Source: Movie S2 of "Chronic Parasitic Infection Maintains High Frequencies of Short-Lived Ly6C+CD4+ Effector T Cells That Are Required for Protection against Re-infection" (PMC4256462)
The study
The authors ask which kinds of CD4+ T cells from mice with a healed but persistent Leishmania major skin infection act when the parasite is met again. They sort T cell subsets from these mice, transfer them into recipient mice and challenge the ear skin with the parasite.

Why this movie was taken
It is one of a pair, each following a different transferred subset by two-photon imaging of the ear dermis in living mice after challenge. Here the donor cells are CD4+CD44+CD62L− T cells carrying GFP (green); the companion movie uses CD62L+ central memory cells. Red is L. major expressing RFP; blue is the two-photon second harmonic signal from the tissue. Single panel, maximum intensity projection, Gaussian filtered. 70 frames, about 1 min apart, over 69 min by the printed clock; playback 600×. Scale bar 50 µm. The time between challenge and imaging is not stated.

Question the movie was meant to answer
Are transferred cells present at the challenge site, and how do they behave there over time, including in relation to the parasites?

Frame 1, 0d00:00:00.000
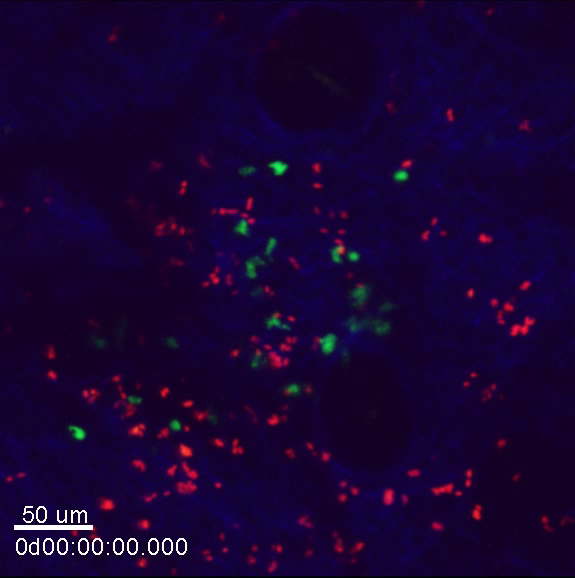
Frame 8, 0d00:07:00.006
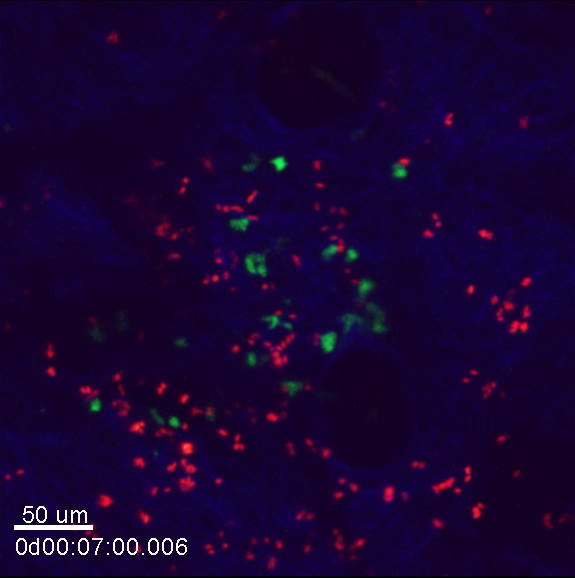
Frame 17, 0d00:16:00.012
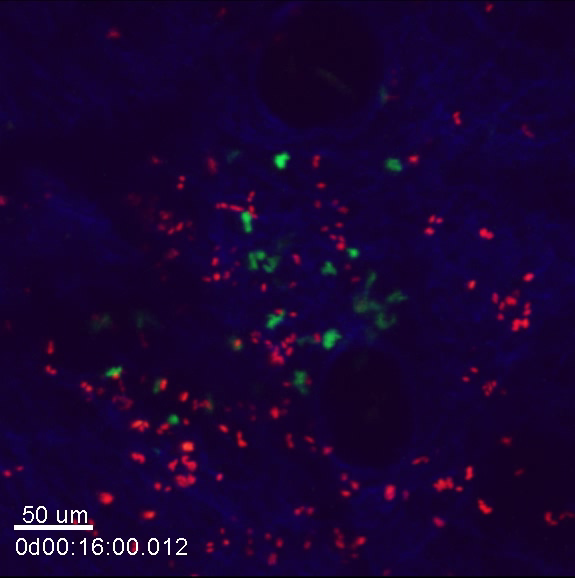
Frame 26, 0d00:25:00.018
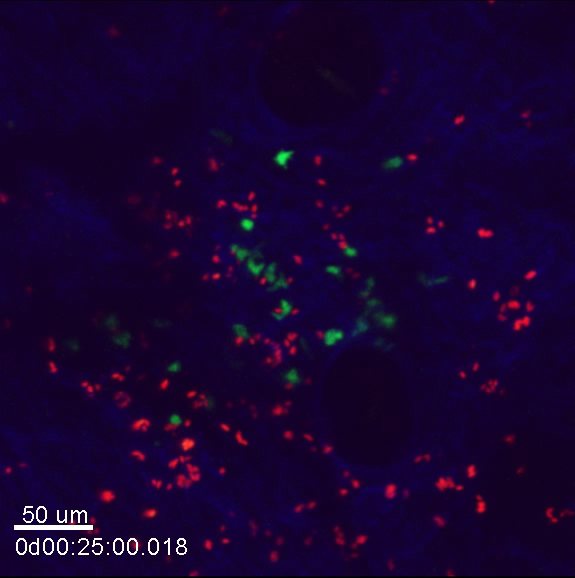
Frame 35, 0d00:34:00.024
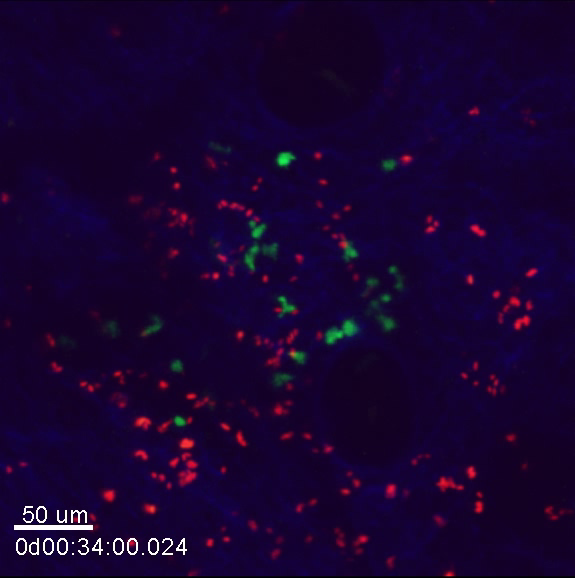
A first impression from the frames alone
One T cell appears to make a closed circuit and return to the same infected ring about 45-50 min after leaving it. The notes describe these as separate episodes. Read in order, they join into one plausible path. In frame 1 a T cell adjoins the ring-like parasite group. By frame 8 it has reached the stationary round T cell, and it sits against it in frames 10-12. It overlaps another parasite in frames 16-20 and steps off in frames 22-24. It stays above that area in frames 26-34, about 40 µm from the ring, then turns back in frames 36-48. It reaches the same ring in frames 50-52 and stays with it until about frame 66. The first stay ended within a few minutes and the second lasted about 15 min. If this is one cell, effector-type cells may patrol a home range and reassess the same host cell, with a changed outcome. A confined random walk would also produce returns, so directed revisiting is inference.

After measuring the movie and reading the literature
T cell leaves and revisits one infected site
In infected mouse skin, one T cell probably left a ring of parasites, wandered about 40 µm away and came back some 48 minutes later for about 17 minutes, but chance wandering produces such loops and stays, so there is no evidence that it returned on purpose.

A T cell that leaves an infected cell and returns would matter if the return were purposeful. The tests that could be run do not support that, and the decisive ones (3D tracks, secured identity, a signalling reporter) cannot be run on this projected film. What remains is one loop by one cell in one movie.

The loop itself is there at one frame per minute. The cell starts 7 µm from a small ring of parasites, moves to a round stationary T cell, lies beside it around f8-12, passes over another parasite at f16-21, hovers about 40 µm from the ring, and is back at f51-52, about 48 min after leaving. It then stays near the ring to f69, crawling at 4.0 µm/min and bending into a crescent along the edge at f58-63.

That it is one cell is likely, about 0.85. In the window the first reader feared, f42-48, no other cell is close enough to confuse. The weak links are the contact at f8-13 and the dim passage at f18-21. Across the contact the mover stays about half as bright as the stationary cell, arguing against a swap, and automatic linking joins f14-70. Contact in depth, and the ring being one host cell, are inferred.

The interpretation fails on three counts. First, the visits cannot be compared: the cell was already at the ring when filming began, so the first stay has unknown length. Second, returning is within chance. Walks rebuilt from this cell's own steps return in 6-8% of unconfined and 20-23% of confined excursions, steps keep direction for about a minute only, and among 8 tracks with wide excursions only this one returned. Third, the long stay is not special to the ring. Stays of 17 frames within 11 µm occur in 23 of 24 tracks and 97% of null walks, and this cell made one at f21-37 away from the ring. In favour of holding, only 2-6% of simulated returns stay that long at the ring, but this is one event chosen afterwards. A second T cell also crossed the ring at f11-15, so the site lies on local traffic.

Movie S1 cannot test this: its single T cell hardly moves. The paper mentions only 'dynamic patrolling behavior'; Fig. 4 and Figs S2 and S4 contain no imaging. The nearest paper opened describes back-and-forth effector T cell migration in lung; confined T cell movement is known in L. major skin. New here is only one described revisit.

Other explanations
1. Identity swap with the stationary cell, f8-13. For: boundaries merge; at f9 to 10 the neighbour is closer than the cell's own next position (5.6 against 7.7 µm). Against: the roughly twofold brightness difference persists. 0.08.
2. Swap in depth, f17-21. For: green nearly disappears at a parasite. Against: residual green persists and no other detected cell is within 14 µm. 0.07.
3. Directed revisiting or home-range patrol. For: small net displacement; long stay at the ring. Against: 1 return among 8 wide-ranging tracks, null returns of 6-23%, no directional memory. 0.05.
4. Changed outcome between visits. Against: the cell was already at the ring at f1, so the first stay has unknown length. Not testable.
5. Holding by antigen or chemokine at the ring. For: 2-6% of simulated returns stay as long; crescent shape along the edge. Against: equal stay away from the ring, stays in 23 of 24 tracks, no arrest. 0.2, compatible with the best explanation.
6. Drift, splice or bleaching. Against: drift of about 2 px or less, no duplicates, stable channel means. Under 0.02.

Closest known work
Nearest: PMC5647329 (opened, passages). Effector T cells in inflamed lung alternate straight and confined migration, some moving 'back-and-forth for tens of minutes', and modelling links this to a balance of search area and contact time. Same: local back-and-forth search. Differs: lung, no named revisited cell. Left as new: only one described example of a revisit to a parasite ring in skin.
PMC10730873 (opened, passages): L. major-specific Th1 cells in skin, 56.2% confined and slow tracks against 35.2% of controls. Same: parasite and confined effector CD4 movement. Differs: TCR-transgenic cells, no return analysis in the passages read.
PMC8172142 (opened, passages): review reporting Filipe-Santos 2009, where specific CD4 T cells slow and confine and only some form stable contacts. The original was not found and not read.
PMC4866325 (opened, passages): skin CD4 memory cells keep moving while confined around hair follicles. Differs: follicle rather than parasites.
PMC2837408 (opened by keyword): Leishmania granuloma imaging; no re-contact passage found.

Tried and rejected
- Unusual holding at the ring, kept in my first version: weakened by a check (17-frame stays in 23 of 24 tracks, in 97% of null walks, and in this cell away from the ring).
- This cell's own earlier positions as sites: of 23 with a later excursion beyond 30 µm, 10 were approached again within 8 µm. These are neighbouring points on one path, so not independent returns.
- Swap near f42-48: no competitor within 14 µm.
- Drift: about 2 px or less against a 42 µm excursion.
- Stay measured with a fixed ring centre: the observed cell did not meet the criterion; redone with the moving ring.
- Ring intensity as parasite loss: noisy, falls late, confounded by T cell overlap and depth.
- Full turns by angle: unreliable near the centre.
- Searches for repeated contacts found nothing relevant.

